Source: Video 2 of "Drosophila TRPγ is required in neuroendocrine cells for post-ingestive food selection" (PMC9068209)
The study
The authors ask how fed and starved adult fruit flies choose between D-glucose (nutritive) and L-glucose (sweeter, not nutritive), and test whether TRP cation channels, including TRPγ, play a part.

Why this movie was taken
It belongs to a behavioural test of taste and proboscis movement; Video 1 is the matching control fly. Here a trpγ1 mutant, starved for 18 h, is held in a cut P200 pipette tip with only its head outside. In this assay flies are first given water until they no longer respond to it; then the labellum (the fly tongue) is touched with a piece of Kimwipe soaked in sugar, here 200 mM L-glucose, up to three times. Single view through a stereomicroscope camera, ordinary colour, no fluorescent marker. For timing measurements the authors recorded at 8 frames per second (125 ms); whether this file keeps that rate is not stated. No clock or scale bar is visible in the two frames seen.

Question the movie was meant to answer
What does the proboscis of this mutant do when the labellum is touched with the sugar, how quickly, and is there any visible movement problem?

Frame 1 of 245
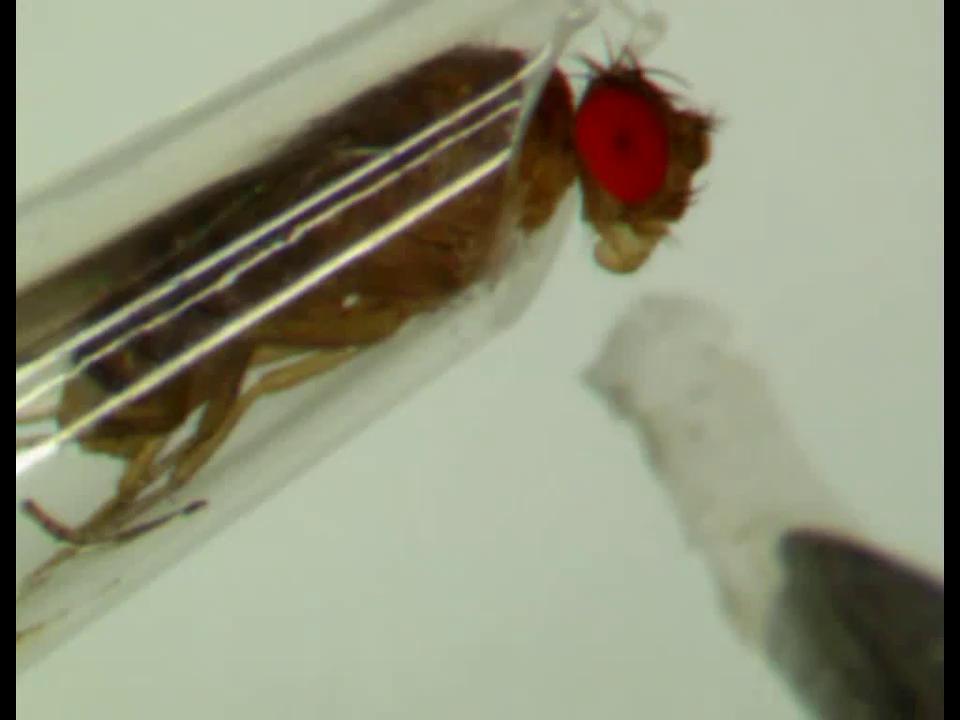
The system is a taste-to-motor reflex in a hungry fly. In other work on *Drosophila*, sugar binds Gr5a/Gr64-family receptors on neurons in the labellar taste bristles. Their axons excite circuits in the subesophageal zone, which drive motor neurons to lift the rostrum, extend the haustellum and spread the labellar lobes. Starvation usually strengthens this pathway through neuromodulators such as dopamine. L-glucose tastes sweet but yields no usable energy, so a quick extension would report taste and hunger rather than nutrient value. TRPγ is a cation channel already linked to leg proprioception and fine motor control, so the trpγ1 mutant could in principle fail at sensing, at central processing or at movement. This touch test asks whether detection and the extension movement still work.

The reflex is now at rest: the proboscis is folded under the head, with only the pale mouthpart tip showing below the eye, and the sugar-soaked wick sits just short of it. The legs are inside the pipette tip, so their tarsal taste neurons cannot reach the wick, and any sugar contact should come through the labellum. The absence of extension here says nothing yet about the mutation, because the taste neurons have not visibly been touched.

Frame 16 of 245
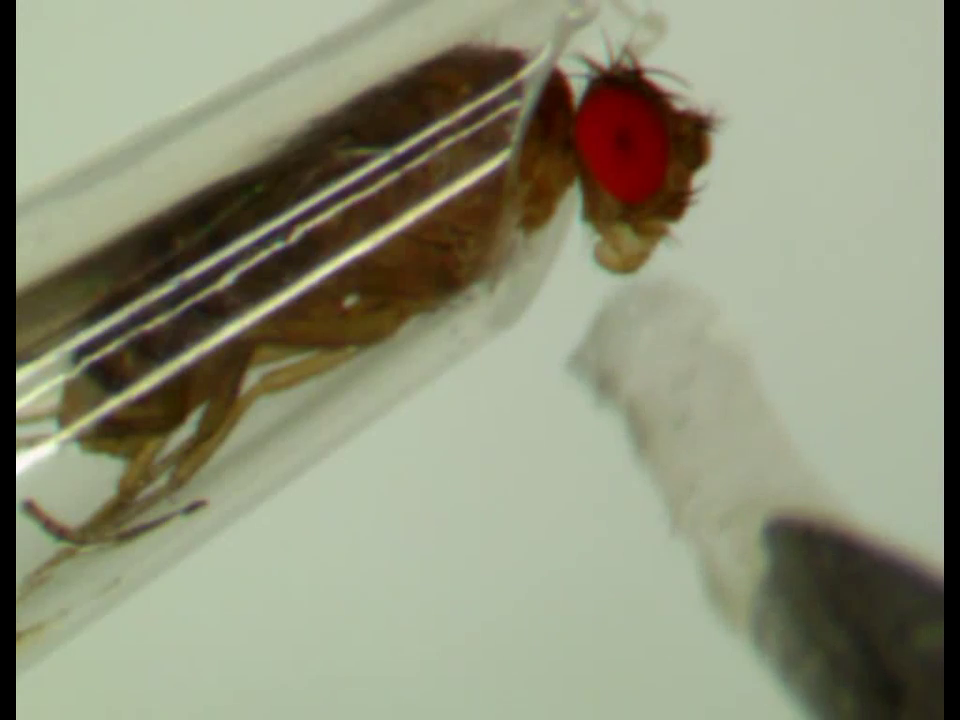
The reflex stays at rest: the proboscis remains folded, and the head holds its posture while the wick comes almost up to the labellum. Sweet neurons are contact chemoreceptors, so sugar has to enter the pore at a bristle's tip before they can fire, and a narrow gap still seems to separate the labellum from the wick. The sight of the approaching wick, or moist air around it, is therefore not enough to release extension in this hungry mutant. That makes a later extension easier to attribute to contact, though touch and water could still contribute alongside sugar.

The labellar bristles are too fine to resolve here, so a brief touch by one or two of them cannot be excluded. Without clear contact, the response delay cannot yet be timed, and the stillness is no evidence of a taste or motor defect.

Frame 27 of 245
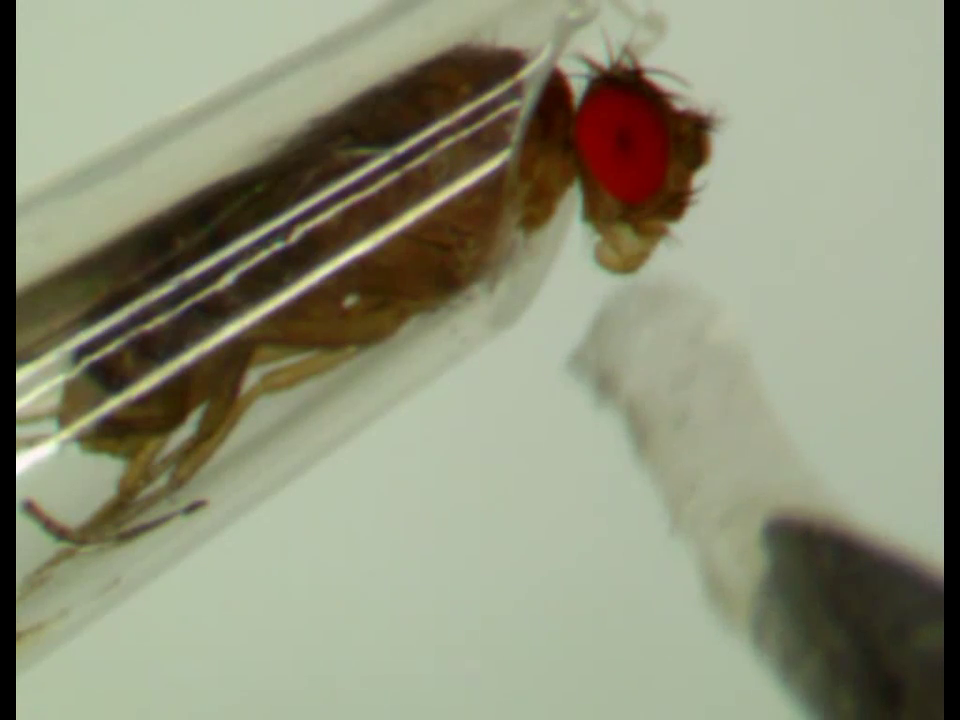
The reflex has not visibly changed: the mutant keeps its proboscis folded and its head steady while the wick waits just short of the labellum, with the gap apparently still open. Frames 16 to 27 repeat a single picture, so this adds one instant of rest rather than a long wait. It shows the fly's starting posture, but cannot show how long hunger and a nearby wet wick fail to drive the proboscis motor neurons.

The stillness therefore bears little on the hidden bristle touch raised earlier. In other work, starved flies usually extend within a fraction of a second of sweet contact, but if each picture is one 125 ms exposure, no more than about that time is sampled here. Probably no effective contact has occurred, although a mutant that detects or relays the sugar poorly could look the same. Response delay and movement quality remain untested.

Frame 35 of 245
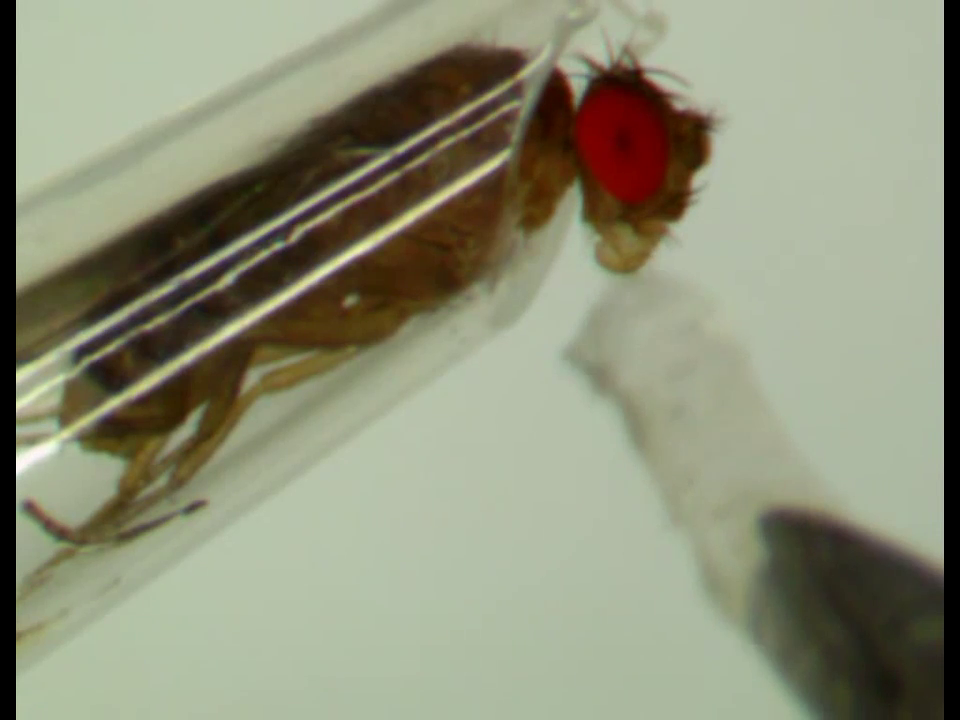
The reflex remains unreleased, even though the mutant's labellum is now at the edge of possible contact with the sugar. The wick has crept up until almost no gap shows beneath the labellum, while the proboscis stays folded and the head neither reaches toward the wick nor pulls back. Taste bristles project beyond the labellar surface, so some tips could already be in the liquid. The wick's soft outline and the single side view cannot show whether they are, or whether the two are aligned in depth.

If a few bristles are wetted, sweet-neuron firing may still be too weak or too recent to bring the proboscis motor neurons to threshold. If none are, the sugar has not yet been tasted. The wick closed the gap in one step at frame 28 and the picture then repeats, so this is one instant of possible contact rather than a lasting failure to respond. It does not show a taste or motor defect.

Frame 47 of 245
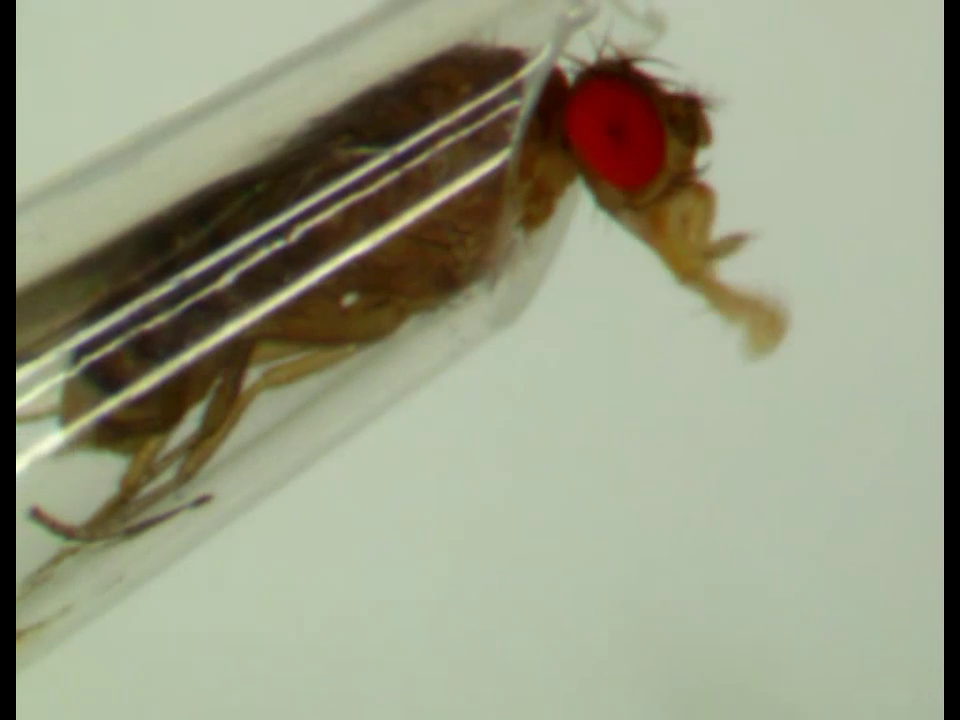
The mutant has now released the proboscis extension reflex, so its motor neurons and muscles can carry the movement through: the rostrum is swung out, exposing a maxillary palp, and the haustellum carries the labellum well away from the head. At frame 37 the mouthparts meet the wick, the head dips toward it, and the eye-to-tip distance has gained roughly a third of what it will gain. This is probably the first partial extension, although blur and the wick's edge make that figure rough. Full extension appears at frame 47, just as the wick is gone, with the head now lifted and tilted back. Neck muscles are therefore probably helping to aim the reach.

Sweet-neuron firing from L-glucose probably drove this, since water responses are extinguished beforehand in this assay, although touch could add. With the wick gone, sugar left on the bristles or lingering central activity may be sustaining extension, perhaps as a search for the lost food.

Frames 37 to 46 repeat one picture, so visible contact and full extension are one picture apart, and the last folded posture is one picture earlier. If each picture is one 125 ms exposure, the response took about 0.25 s or less, barring a cut. That argues against gross motor failure. Subtler slowing needs the control and faster sampling.

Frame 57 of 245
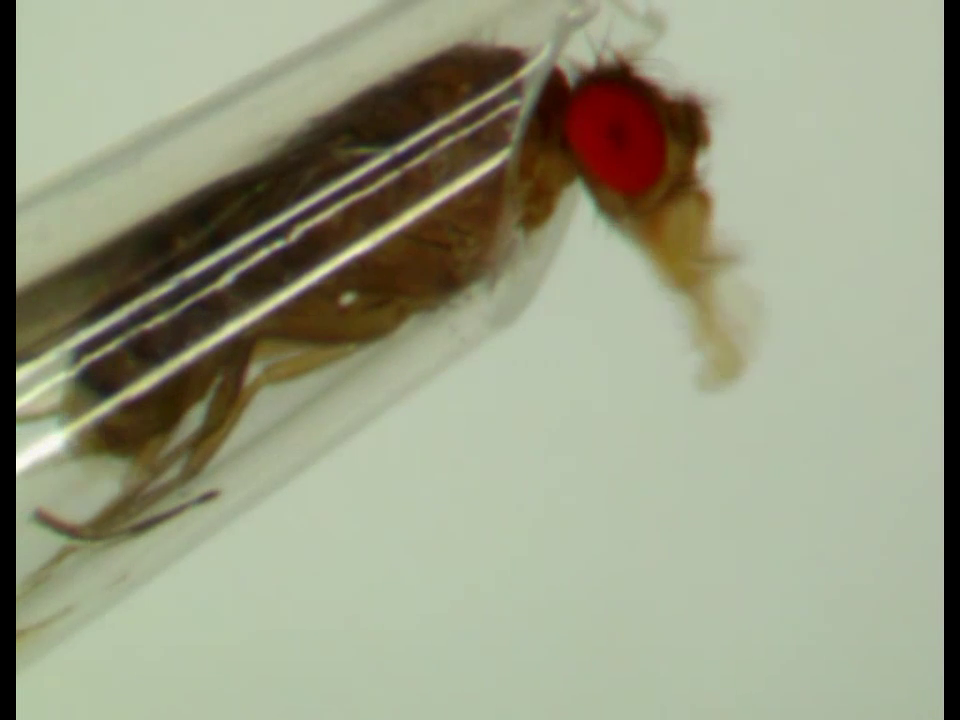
The mutant is now redirecting its extended proboscis rather than retracting it: the rostrum stays protracted, while the haustellum and labellum swing down and back at frame 57. The distance from the eye to the labellar tip is unchanged, so no reach has been lost. The blurred labellum, with a faint trace at its forward position, indicates rapid movement. Motor neurons and muscles at the proboscis joints can therefore still change its direction, which argues further against gross paralysis. With no wick present, this may be a search driven by residual L-glucose or lingering central taste activity, though it could also be the first step of folding.

A hind leg and the abdomen shift at the same moment, and the head dips slightly, so the movement is not confined to the proboscis. The picture is unchanged from frame 47 to 56, so the swing is again a single step with no measurable speed.

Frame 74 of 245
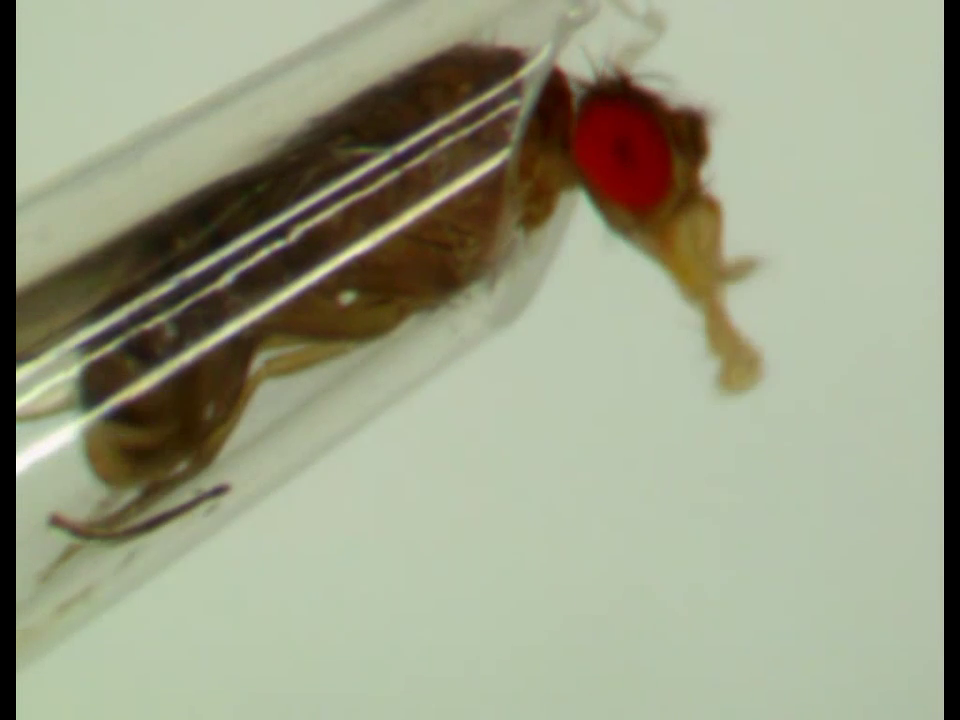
The mutant is keeping its proboscis out with no food in contact: the rostrum stays protracted, and the haustellum and labellum, now sharp, have swung slightly forward instead of folding. This weakens my earlier suggestion that the backward swing was the start of retraction. Motor drive to the proboscis evidently outlasts contact with the wick, probably through sugar left on the bristles or lingering central taste activity. The small reversal fits a local search, though one swing back is little evidence.

The head also tips slightly down and the abdomen curls ventrally, its tip bending onto the hind legs. Abdominal muscles are therefore working alongside the proboscis, perhaps in general arousal or a struggle against confinement.

These changes appear in one step between frames 68 and 71, after an unchanged picture since frame 57. Each picture could be one original 125 ms exposure played slowly, so neither the duration of extension nor the swing's speed can be measured here.

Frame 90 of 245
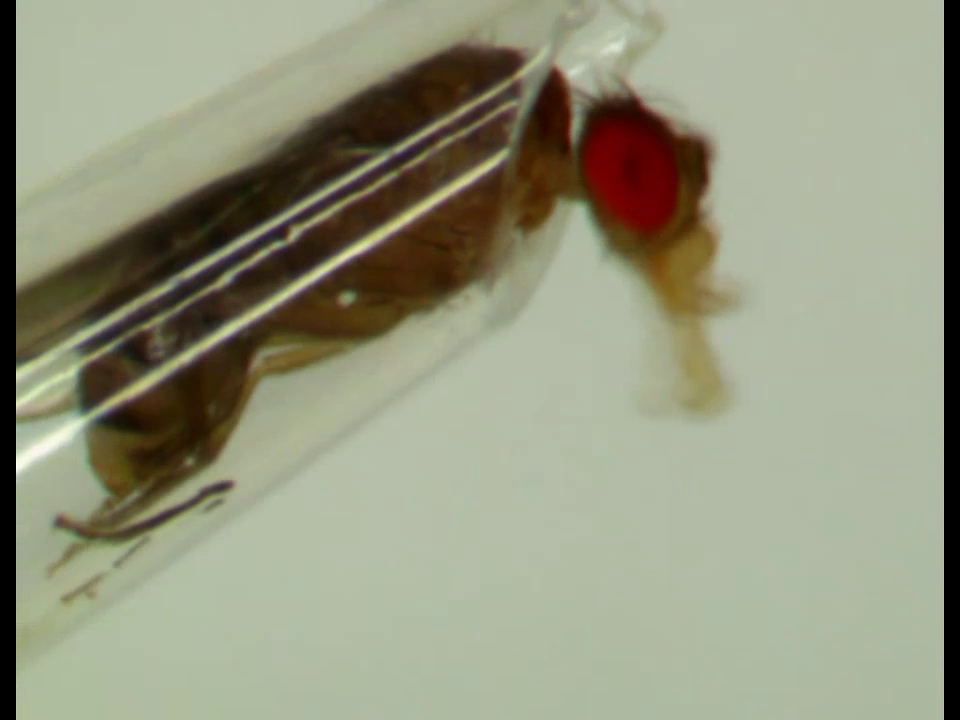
The mutant is still driving its extended proboscis with no food in contact, now swinging it back toward the body. The head dips a little by frame 82 and further by frame 90, as the rostrum and haustellum turn backward under it. Neck muscles are therefore probably working alongside the proboscis muscles.

At frame 90 the labellum is smeared, with a fainter trace behind its main position. It probably passed between the two within one exposure, though blending of pictures could look similar. Following the earlier back-then-forward swing, this renewed backward sweep favours repeated search over simple retraction, because the proboscis stays long. Sugar left on the bristles or persistent central taste activity could sustain it, but general struggling remains possible: the curled abdominal tip also changes shape slightly.

Reversing direction argues further against gross motor failure. Subtle defects in precision or speed cannot be judged from these few distinct pictures.

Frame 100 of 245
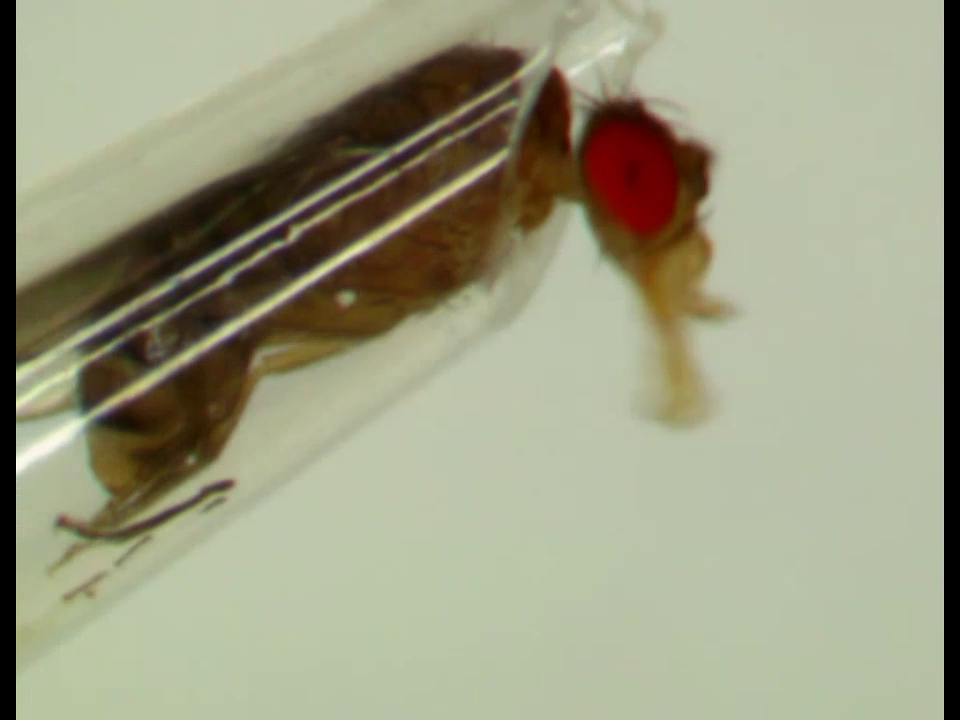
The mutant is still holding its proboscis out without food, and has now swung the haustellum a little further back beneath the head. The labellum also sits slightly lower at frame 100, so the proboscis is reaching down rather than folding, and the extensor motor drive evidently persists. The maxillary palp, carried on the rostrum, is now sharp while the labellum is smeared on both sides. Most of the movement is therefore probably at the rostrum-haustellum joint, on a fairly steady base. The labellum looks broader, which could mean its lobes are spreading as they do before drinking, but the smear could produce the same outline.

The abdomen and visible legs keep their posture through this step, which weakens general struggling as its cause and favours a proboscis-specific search, probably sustained by residual L-glucose or lingering central taste activity. The picture is essentially unchanged from frame 90 to 98, so this one step still gives no reliable speed.

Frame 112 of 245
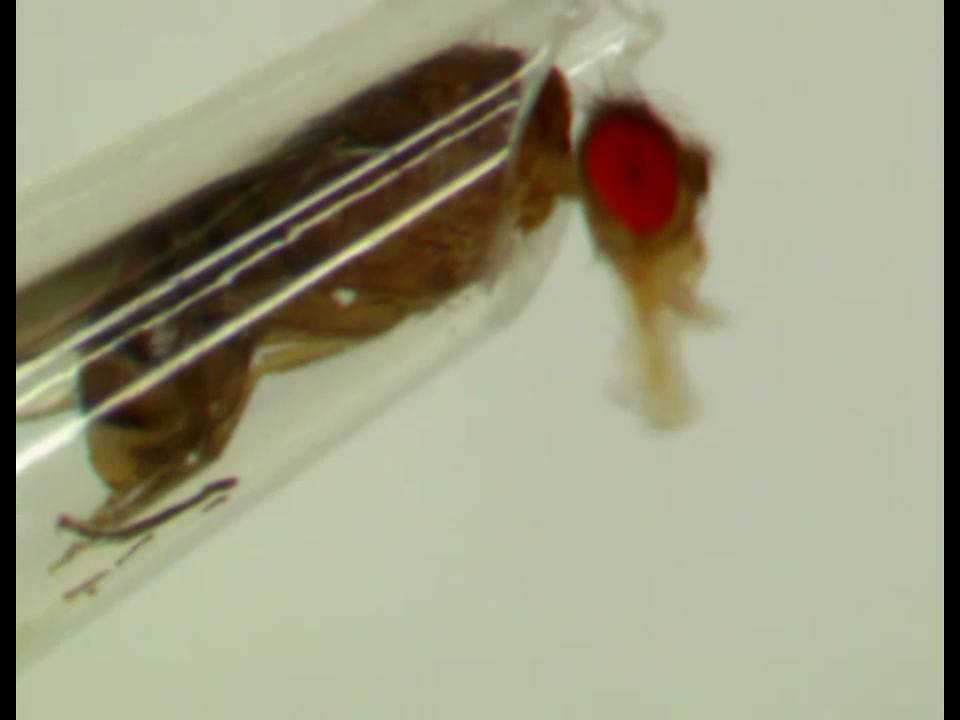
The mutant is still driving its proboscis in the extended position without food, and the backward sweep now involves the base as well as the tip. By frame 112 the haustellum and labellum have swung further under the head. The maxillary palp, sharp at frame 100, is smeared and tilted downward, so the rostrum that carries it is probably turning too, although the palp could be moving on its own. The head stays nearly in place, and the abdomen and visible legs hold their posture, which again points to proboscis muscles rather than general struggling.

The labellum reaches as low as before, so the proboscis has not shortened into retraction. A second, fainter labellar trace lies behind the main one, compatible with a rapid swing or with blended pictures. However, the last few distinct pictures all step backward, so they may be one continuing sweep, and my case for repeated search is weaker than I suggested. Residual L-glucose or lingering central activity remains the likely drive.

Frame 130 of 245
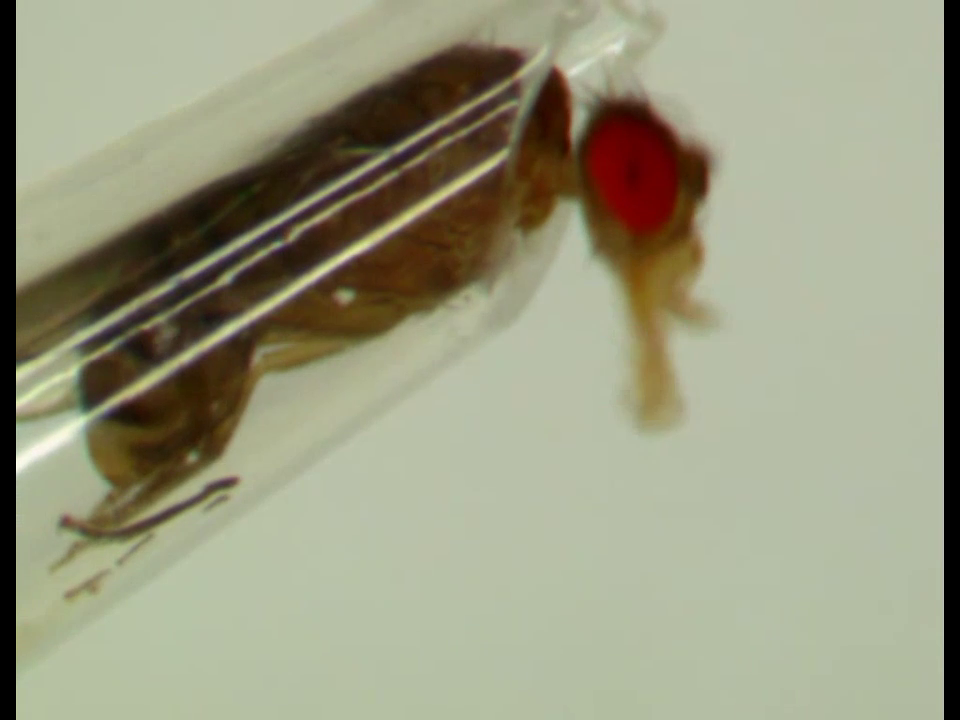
The mutant is still holding its proboscis out with no food in contact, and the backward sweep continues. By frame 121 the labellum is clearer and sits further back than its main outline at frame 112, by about as much as in the previous step, at the same reach below the head. Extensor drive to the rostrum and haustellum therefore persists, probably sustained by residual L-glucose or lingering central taste activity. The reduced smear could mean that the haustellum was moving less while this picture was exposed, but the equal displacement gives no sign that the sweep as a whole has slowed.

The labellum now lies between the main outline and the fainter trace at frame 112. If that trace was a real position, the proboscis went further back and partly returned, which would fit small search swings; otherwise the steps so far look like one continuing sweep.

The maxillary palp is also sharper, and the head and legs are steady, so the fly can hold this posture without obvious collapse or coarse tremor. Only one distinct step occurs, between frames 118 and 121, so finer tremor or slowing cannot be judged.

